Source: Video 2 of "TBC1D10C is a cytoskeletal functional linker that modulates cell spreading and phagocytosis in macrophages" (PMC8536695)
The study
The authors ask what TBC1D10C, a protein with GAP activity that acts on small GTPases, does in macrophages. They compare bone marrow-derived macrophages (BMDMs) from wild-type and TBC1D10C knockout mice, and also use RAW 264.7 macrophages overexpressing the protein.

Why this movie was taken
It belongs to the live imaging of cell shape, spreading and filopodia in BMDMs. One of a pair of movies, it shows a single living BMDM on a glass-bottom dish. The genotype is not given in the caption or frames; it is probably knockout, but this is unsure. The image is greyscale, apparently transmitted light, with no fluorescent marker described. There is one panel. Two black arrowheads mark sites at the cell edge, and a printed label refers to filopodia. According to the methods, BMDMs were filmed in a single plane at 37 °C with a 40x objective, every 2 s for 30 min; no clock is printed, and some file frames are repeats. Scale bar 50 µm.

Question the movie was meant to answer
How do the cell outline and the filopodia of a living macrophage behave over time, in particular at the marked sites?

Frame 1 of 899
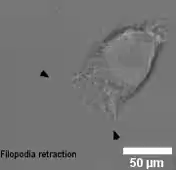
A single bone marrow-derived macrophage is spread on glass, where it can push its membrane outward, attach and pull back. In macrophages generally, Arp2/3-branched actin drives broad, thin lamellae. Filopodia are thin bundles of parallel actin that extend by polymerisation at their tips and shorten when actin flows rearward and disassembles faster than it is added, helped by myosin pulling and loss of adhesion. Rac, Cdc42 and Rab35 help set this balance. TBC1D10C, as a GAP, switches small GTPases off, so its loss would be expected to alter spreading and protrusion. The genotype here is uncertain, so this cell alone cannot test that.

The macrophage starts out asymmetric. One long flank is smooth and sharply contoured, suggesting a thick, taut margin with little protrusion. The opposite side thins into a low, granular, irregular skirt, probably lamella with ruffles or adhesions, and a narrow tapering process juts from its lower end. A second ruffled patch sits at the far pole. The arrowheads point to the two outer parts of the thin side, and the printed label says "filopodia retraction", but one frame cannot show whether these processes are growing, stable or withdrawing. The contrast is optical relief, so actin itself is not visible.

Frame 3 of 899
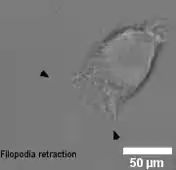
The macrophage holds its shape over this very short interval. The tapering process and the granular outer part of the thin side, both marked by arrowheads, keep the same reach, and the smooth flank and ruffled far pole stay in place. Slight tonal shifts over the cell body are no more than compression, so they do not show cytoplasm moving.

This stillness does not mean the actin is idle. At most a few seconds have passed, and some file frames are repeats. In other cells filopodia commonly lengthen or shorten by a few micrometres per minute or less, which would amount to only a fraction of a micrometre here, too little to see at this resolution. Tip assembly and rearward flow could be balanced, or a slow withdrawal could already be under way. What can be excluded is an abrupt collapse or detachment of either marked site, so the labelled retraction is not yet visible.

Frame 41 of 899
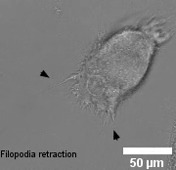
The macrophage is reorganising its thin side while the cell body stays anchored. The fine detail emerging early in this interval is mainly the compression clearing, so it is not new growth. It corrects my earlier reading: the granular skirt is fringed with many filopodia, and a round outline, probably the nucleus though a large vacuole is possible, lies just behind it.

Once the detail is clear, the fringe between the two arrowheads loses some of its long, fine spikes and becomes shorter and more uneven. At the lower site, several splayed filopodia give way to one tapered process as the adjoining margin curves inward. Actin loss at the bases of the filopodia and myosin-driven pulling between remaining adhesions would probably produce this, although focus could hide some faint tips. The upper marked process keeps its thick shaft and a faint distal thread, so it has not clearly withdrawn. The far pole's ruffles keep remodelling, changing from loops to splayed folds, so protrusion continues there too.

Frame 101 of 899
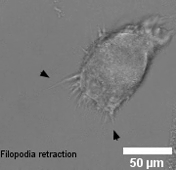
The macrophage is drawing in its thin side while spreading at the opposite pole, a pattern that suggests front-rear polarity, though net migration is not yet shown. Between the arrowheads the skirt margin withdraws a few micrometres and smooths into a clearer edge, leaving a comb of straight spikes. Some are probably retraction fibres, membrane threads still stuck to the glass as the edge pulls back, rather than new filopodia. The rounded outline behind the skirt fades, perhaps because this region thickens or leaves focus.

At the lower site, the thick shaft shortens to a blunt corner with fine threads, partly because cytoplasm fills the hollow beside it, reversing the earlier inward curve. The upper process remains long and straight, so it is still anchored and probably under tension.

At the far pole, ruffles broaden and a wide lamella fills in beside the body, whose old edge persists as an internal ridge. Rac-driven branched actin probably powers this advance, while myosin contraction pulls in the other side.

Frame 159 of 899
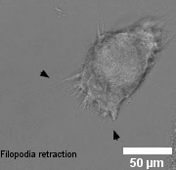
The macrophage is shifting thick cytoplasm inward while its margins keep remodelling, so the earlier front-rear pattern does not hold. Its thick central mass becomes rounder and more distinct nearer the far pole, leaving a thinner zone behind the marked side. Cortical actomyosin contraction probably drives this gathering, with adhesions holding the periphery in place.

At the lower site, the blunt corner first narrows to a slender spike, then broadens into a tapered process while its finest threads disappear. Cytoplasm flowing in or new actin growth could thicken it, so this is not simple retraction. The margin between the arrowheads briefly smooths, then becomes scalloped with small protrusions, suggesting renewed actin assembly among anchored spikes. The upper process thins at its shaft but keeps a faint, long distal thread, so its tip still seems attached.

The far pole's folds draw back and compact, leaving fine threads outside, probably retraction fibres. Protrusion there is therefore cyclic ruffling rather than a sustained advance.

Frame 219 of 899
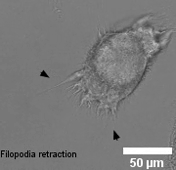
The macrophage now clearly pulls in its lower marked corner, the best match so far to the labelled retraction. The tapered process first keeps its length, then broadens and loses its thick tip; the margin rounds off several micrometres further in, leaving a fringe of separate spikes. Myosin contraction with local loss of adhesion probably drives this. Some spikes may be retraction fibres, though the later splayed ones could include new filopodia.

The upper process behaves differently. The margin beside its base withdraws and the shaft becomes a tapering cone, while the distal thread holds its reach, which suggests a still-attached tip under tension.

Between the two sites, the oval outline reappears and then dims, so its earlier fading was not a loss of the structure; a nucleus remains probable.

At the far pole, granular cytoplasm compacts into a knob beside the rounded central mass, then two folds extend outward, probably another round of branched-actin protrusion. The once-smooth flank bows out and shows short, fine projections.

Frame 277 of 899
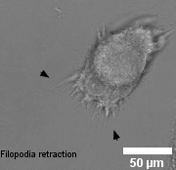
The macrophage continues to draw in its marked side while still making small protrusions elsewhere, so contraction and actin assembly are acting locally. At the lower site, the corner first pushes out slightly, then withdraws and merges into a rounded, spiky margin. Long fine threads become visible there late in the interval. They could be new filopodia or retraction fibres exposed as the edge pulls back.

The upper process holds its distal thread for most of the interval, then its thick cone shortens and the thread becomes much fainter. This suggests withdrawal has begun, but a faint distal trace remains and a focus shift may contribute, so tip detachment is not shown.

Along the once-smooth flank, a small ruffle forms and subsides, while spikes at the opposite shoulder lengthen, probably by actin polymerisation. At the far pole, the boundary between the knob and the central mass softens as granular cytoplasm becomes more continuous, and the outer folds keep reshaping without a sustained advance.

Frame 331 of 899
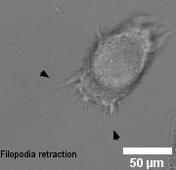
The macrophage renews protrusion at the upper marked site while its cell body rounds up, so the withdrawal I suggested there was not sustained. The thread first stays faint, then becomes distinct again and reaches well beyond the arrowhead, with a longer tapering shaft. Actin polymerisation within the process could drive this, but some of the gain may be an attached thread coming back into focus.

At the lower site, the long, slanted threads disappear, then finer, straighter ones appear below the rounded margin and fade. These could be short-lived filopodia, or threads passing through focus. The margin itself hardly withdraws further and keeps a stubby process.

The thick central mass gains a sharper rim, including on its far-pole side, probably because cortical tension rounds it above a thinner, adherent periphery. The paired shoulder spikes give way to a single taper, while the far pole's folds draw out into longer, pointed extensions. Retraction is therefore local and reversible in this cell.

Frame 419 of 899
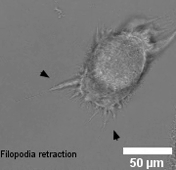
The macrophage's upper marked process now splits into two parts that behave differently. Its thick shaft becomes a shorter, sturdier cone ending near the arrowhead, while a fine, faint thread runs on well past its earlier visible end. The cytoplasm is probably drawing back along a thread still stuck to the glass, as in a retraction fibre. Because that thread comes and goes in visibility, the regrowth I suggested last time was more probably an attached thread coming back into focus.

At the lower site, the stubby process resolves early into a splay of slender filopodia, which lengthen and then shorten a little. They stay rooted in a margin that barely moves, so actin assembly and rearward flow are probably nearly balanced there.

The opposite shoulder trades its single taper for a row of spikes. The central mass briefly loses its crisp far-pole rim, then rounds up again inside a compact, ruffled knob, consistent with cortical tension, though focus may contribute.

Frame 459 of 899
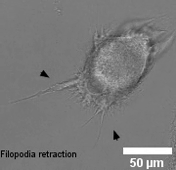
The macrophage redistributes its cytoplasm while staying anchored by long threads at both marked sites. At the upper site, the faint thread steadily sharpens and the shaft loses its abrupt end, extending past the arrowhead as a longer, uneven taper. Cytoplasm is probably moving outward along a thread already in place, so the withdrawal of the shaft in my last note was not sustained.

At the lower site, the splay is reduced to two long threads sharing one tapered root, while the stubbier neighbours disappear. One thread reaches about 20 µm further, mostly early on. At roughly 80 s or less, that is fast for filopodial growth, so an existing thread coming into focus is more likely. The margin between the sites becomes a dense fringe of short spikes, and the oval outline beside the central mass becomes distinct again.

At the far pole, granular cytoplasm fills the knob up to an angular corner, blurring the central mass's rim. Tension between the pole's extensions and the rest of the cell could explain this shape, though a focus shift may exaggerate it.

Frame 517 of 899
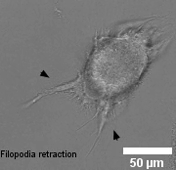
The macrophage's upper process probably loses its hold on the glass, the clearest sign of retraction there so far. Its straight distal thread abruptly bends partway along and its outer half swings toward the lower site, which an attached, taut thread could hardly do. That half then drifts partway back while its visible length falls by roughly half in about a minute, and it ends thicker and blunter. Elastic recoil and actomyosin pulling probably draw it in, though a lifted tip could also leave focus. My repeated view that this tip stayed attached therefore no longer holds.

The lower site does the opposite: its longer thread gains a thick, tapering root and reaches about 10 µm further, probably as cytoplasm flows outward and actin assembles, while the neighbouring thread changes less. Between the sites, the fringe of spikes thins.

The central mass recedes from the opposite shoulder, leaving a thinner zone bordered by a straight, taut-looking edge, consistent with cortical contraction. The far pole's broad folds give way to finer streaks.

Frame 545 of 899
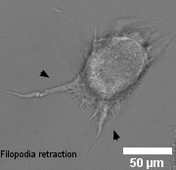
The macrophage's upper process behaves as a mobile arm hinged partway along its length, rather than one steadily withdrawing. Its outer half swings back away from the lower site within about 20 s, straightens, then curves the opposite way around a persistent thickened knot, while a fine distal thread reappears and reaches at least 20 µm further, to the edge of the recorded field. The swing supports a freed distal part. Uneven actomyosin pulling, stored tension or fluid drag could move it, as could twisting of its actin core, which makes free filopodia on glass sweep and rotate in other cell types [PMC8960877]. Because most of that length returns in about 20 s, probably far too fast for actin polymerisation, the shortening I described last time was probably mainly the freed end tilting out of focus.

At the lower site, both threads remain extended; the longer one gains a faint distal stretch, from tip growth or better focus.

The central mass regains a continuous rim at the far pole and fills part of the thinner zone toward the marked side, consistent with cortical tension rounding it. The opposite shoulder's spikes give way to one taper, and the far pole's folds fade, though defocus may contribute.

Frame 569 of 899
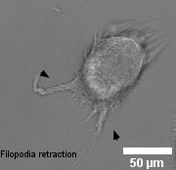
The macrophage's upper process swings through a wide arc about its thickened knot, so the outer part is almost certainly free of the glass. In roughly 16 s or less it sweeps from pointing outward to standing almost at right angles to the shaft, away from the lower site, then pauses. Its end blurs during the sweep, so it is probably tilting up out of focus; a later drop in visible length to about 15 µm could be tilt or true withdrawal. The shaft and knot stay put, so the knot may mark the last adhesion. Uneven actomyosin pulling or twist stored in the actin core could drive the swing, but fluid drag is not excluded.

At the lower site, the longer process changes along its whole length. Its thick root becomes blunt and beaded with little loss of reach, while the distal thread suddenly shows more than 10 µm further out and its outer part thickens. That gain takes about 10 s, too fast for likely actin growth, so an existing distal part is probably shifting in focus, and the bead-like swellings suggest cytoplasm dividing into packets along the process. The shorter neighbour thickens at its base and reaches about 7 µm further, by actin growth or better focus.

The shoulder's single taper becomes several spikes, while the far pole's folds resolve into separate streaks.

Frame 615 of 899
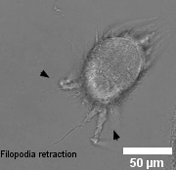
The macrophage now truly pulls in its upper process, matching the printed label. The freed arm first curls back and folds beside its shaft, while the knot creeps toward the body. The knot then jumps about 14 µm inward in at most 16 s, leaving a short hairpin. This pattern suggests a slipping adhesion that finally failed, followed by elastic recoil and actomyosin pulling. The faint thread left beyond it is probably a retraction fibre.

At the lower site, the longer process loses its distal thread within about 30 s and ends in a blunt knob, so the anchorage I inferred there did not last. The thread was probably reeled in, though a faint streak beside the knob suggests part may have swung out of focus. Its neighbour thickens, becomes wavy and reaches nearly 20 µm further, probably through cytoplasmic inflow and actin growth, with focus contributing.

The probable nuclear outline reappears inside the rounded mass, which keeps its rim.

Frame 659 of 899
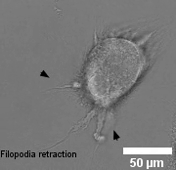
The macrophage finishes folding in its upper process. The hairpin collapses into a compact knob within about 45 s, then the knob creeps to the cell margin, ending roughly 15 µm inside the hairpin's former tip. The thread beyond it grows clearer while its outer end barely moves, so it is probably a retraction fibre left on the glass as actomyosin contraction and membrane tension draw the rest in.

At the lower site, the longer process now repeats this folding. The faint streak beside its blunt end becomes a thick side arm, then shortens into a curl, so the distal part I thought had been reeled in had probably swung aside, at least partly. A fine thread appearing beyond the curl may be another retraction fibre. Its neighbour thickens further out and frays into strands, probably by cytoplasmic inflow.

The far pole's folds sharpen into one pointed taper, perhaps through local actin bundling, while the central mass stays rounded.

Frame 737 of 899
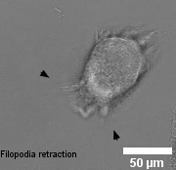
The macrophage loses its last long extension at the lower site, so the marked side is now largely retracted. The neighbouring process lets go of the glass: its distal thread separates visually from the frayed shaft, swings over at most 80 s from pointing outward to pointing toward the upper site, then thickens into a V with the shaft. The bend then jumps about 20 µm inward in at most 26 s. This is the third process to fold before being drawn in, consistent with adhesion failure followed by elastic recoil and actomyosin pulling. The neighbour's earlier lengthening therefore gave no lasting anchorage.

The longer process straightens its curl, then shortens by about 15 µm in roughly 50 s to a compact bulb that creeps further in, probably by absorbing membrane and cytoplasm. The upper knob merges into the margin, leaving several short spikes.

The cell body loses its pointed lower corner and rounds up. The probable nucleus becomes distinct, then blurs, perhaps through a late focus shift. The far pole keeps its extensions, suggesting adhesion persists there.

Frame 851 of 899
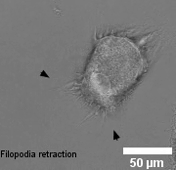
The macrophage finishes absorbing its large lower processes, then appears to draw in further free threads from both flanks. The V and bulb flatten into the edge within about 40 s, probably returning membrane and cytoplasm to the cell, and this margin becomes a low skirt fringed with fine spikes.

Near the upper site, a thread up to about 55 µm long appears beside the flank, vanishes and reappears. It then pivots roughly 45° outward in at most 12 s, swings back, and shortens within about 10 s into a rounded knob that merges with the margin. If it is one process, it is free of the glass, moves through the focal plane and is finally folded or reeled in, as the large processes were.

Along the once-smooth flank, another thread about 35 µm long sweeps toward the lower corner, blurs and foreshortens over about half a minute, and is followed there by a short hooked ridge that lasts about half a minute. The ridge is probably this thread's folded end being drawn in, although a separate brief ruffle is possible.

Late on, a small cluster of spikes reaches about 20 µm beyond the skirt. These may be new filopodia, although older threads returning to focus are possible. The oval outline sharpens near the marked side, supporting a nucleus. The far pole keeps its taper, so adhesion probably persists there.

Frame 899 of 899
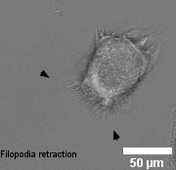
The macrophage ends the movie still remodelling its edge, now with short spikes in place of the long processes it has drawn in. At the lower site, the spike cluster persists for about a minute, then shortens and fades into a fine fringe, while neighbouring spikes nearer the lower corner lengthen for a time. If these were new filopodia, they were short-lived, probably because actin disassembly and rearward flow overtook tip growth, though loss of focus remains possible. Near the upper site, spikes gather into a few curved bundles while a faint thread still reaches toward the arrowhead.

Thick cytoplasm draws back from the lower corner into a narrow wedge, leaving the thin skirt around it, consistent with cortical contraction above an adherent periphery. The probable nuclear outline blurs, so its fate cannot be followed. At the far pole, the rounded rim flattens and folds spread outward, probably through renewed branched-actin assembly.

Higher on the flank, a faint thread about 20 µm long stays in nearly the same place and direction for most of the last minute, unlike the thread that swung and shortened earlier. It is probably a separate, anchored filament. Overall, this cell shows retraction by detachment and folding, but its uncertain genotype prevents linking that to TBC1D10C.

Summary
Times assume 2 s per file frame; repeats make them upper limits. This macrophage stays anchored while its edge remodels. In macrophages generally, actin assembly pushes the membrane out, adhesions hold it, and myosin and membrane tension pull it in; none of these was labelled here.

In the first 7 min, the thin marked side lost skirt and spikes while far-pole ruffles came and went. By about 9 min the lower corner had drawn in. From about 9 to 15 min, the central mass rounded up and long tapered processes became prominent at both sites, partly through improving focus. From about 16 to 18 min the upper process bent and swung, so its outer part had probably detached; by 20.5 min it was a hairpin, then a knob. Both lower processes folded similarly and were drawn in by about 25 min, then absorbed into the margin. At about 27 to 28 min, free-looking threads at both flanks swept and shortened toward the margin. By 30 min, the marked side carried mainly short spikes, while the far pole still protruded.

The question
The movie answers the question partly. The body outline rounds up without clear net migration, and retraction is local, intermittent and partly reversible. It clearly shows the marked sites losing their long processes: the upper one spans roughly 70 µm at frame 459, is a hairpin of about 20 µm at 615, and is replaced by short spikes by 899. Frames 469–569 show it bending and swinging; frames 615–737 show the lower ones folding.

Fine filopodia are less certain, because threads crossing the single focal plane can mimic growth or loss. The thick processes may not be classical filopodia. In sampled frames of the paired movie, which has the same label, a flatter cell keeps its fringe of filopodia to the end, including those at its marked site. One cell per movie, with neither genotype established, cannot show what TBC1D10C does.

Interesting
First, all three long processes bent or folded before being drawn in, and a thread beside the upper site swung before shrinking to a knob. Failed adhesion followed by recoil could explain this. In other cell types, twisting of the actin core makes free filopodia sweep, buckle and coil; depleting myosin V or X slowed their rotation, and earlier work found that blocking myosin II left filopodial movement unaffected [PMC8960877]. I am confident of the folding, not the cause. Fast 3D imaging of actin and membrane, comparing loss of myosin II with loss of myosin V or X, would help.

Second, threads at both sites thickened into shafts before detaching. Cytoplasmic inflow might load or lift the weak adhesions, though focus contributes; my confidence is moderate to low. A volume dye combined with adhesion imaging, such as paxillin or interference reflection, could test the order of events.

Third, by the scale bar the rounded mass is over 50 µm across, large for a typical BMDM. The probable nucleus measures about 20 µm, also large, and only one such outline is seen, which gives no support to a fused cell. The paired cell, with the same bar, is about 85 by 105 µm. A bar error shared by both movies is therefore a serious possibility, and would rescale all my lengths and speeds; unusually large, flat cells remain possible. I am confident of the measurement but not its meaning; a nuclear stain and checking the pixel calibration would distinguish these.

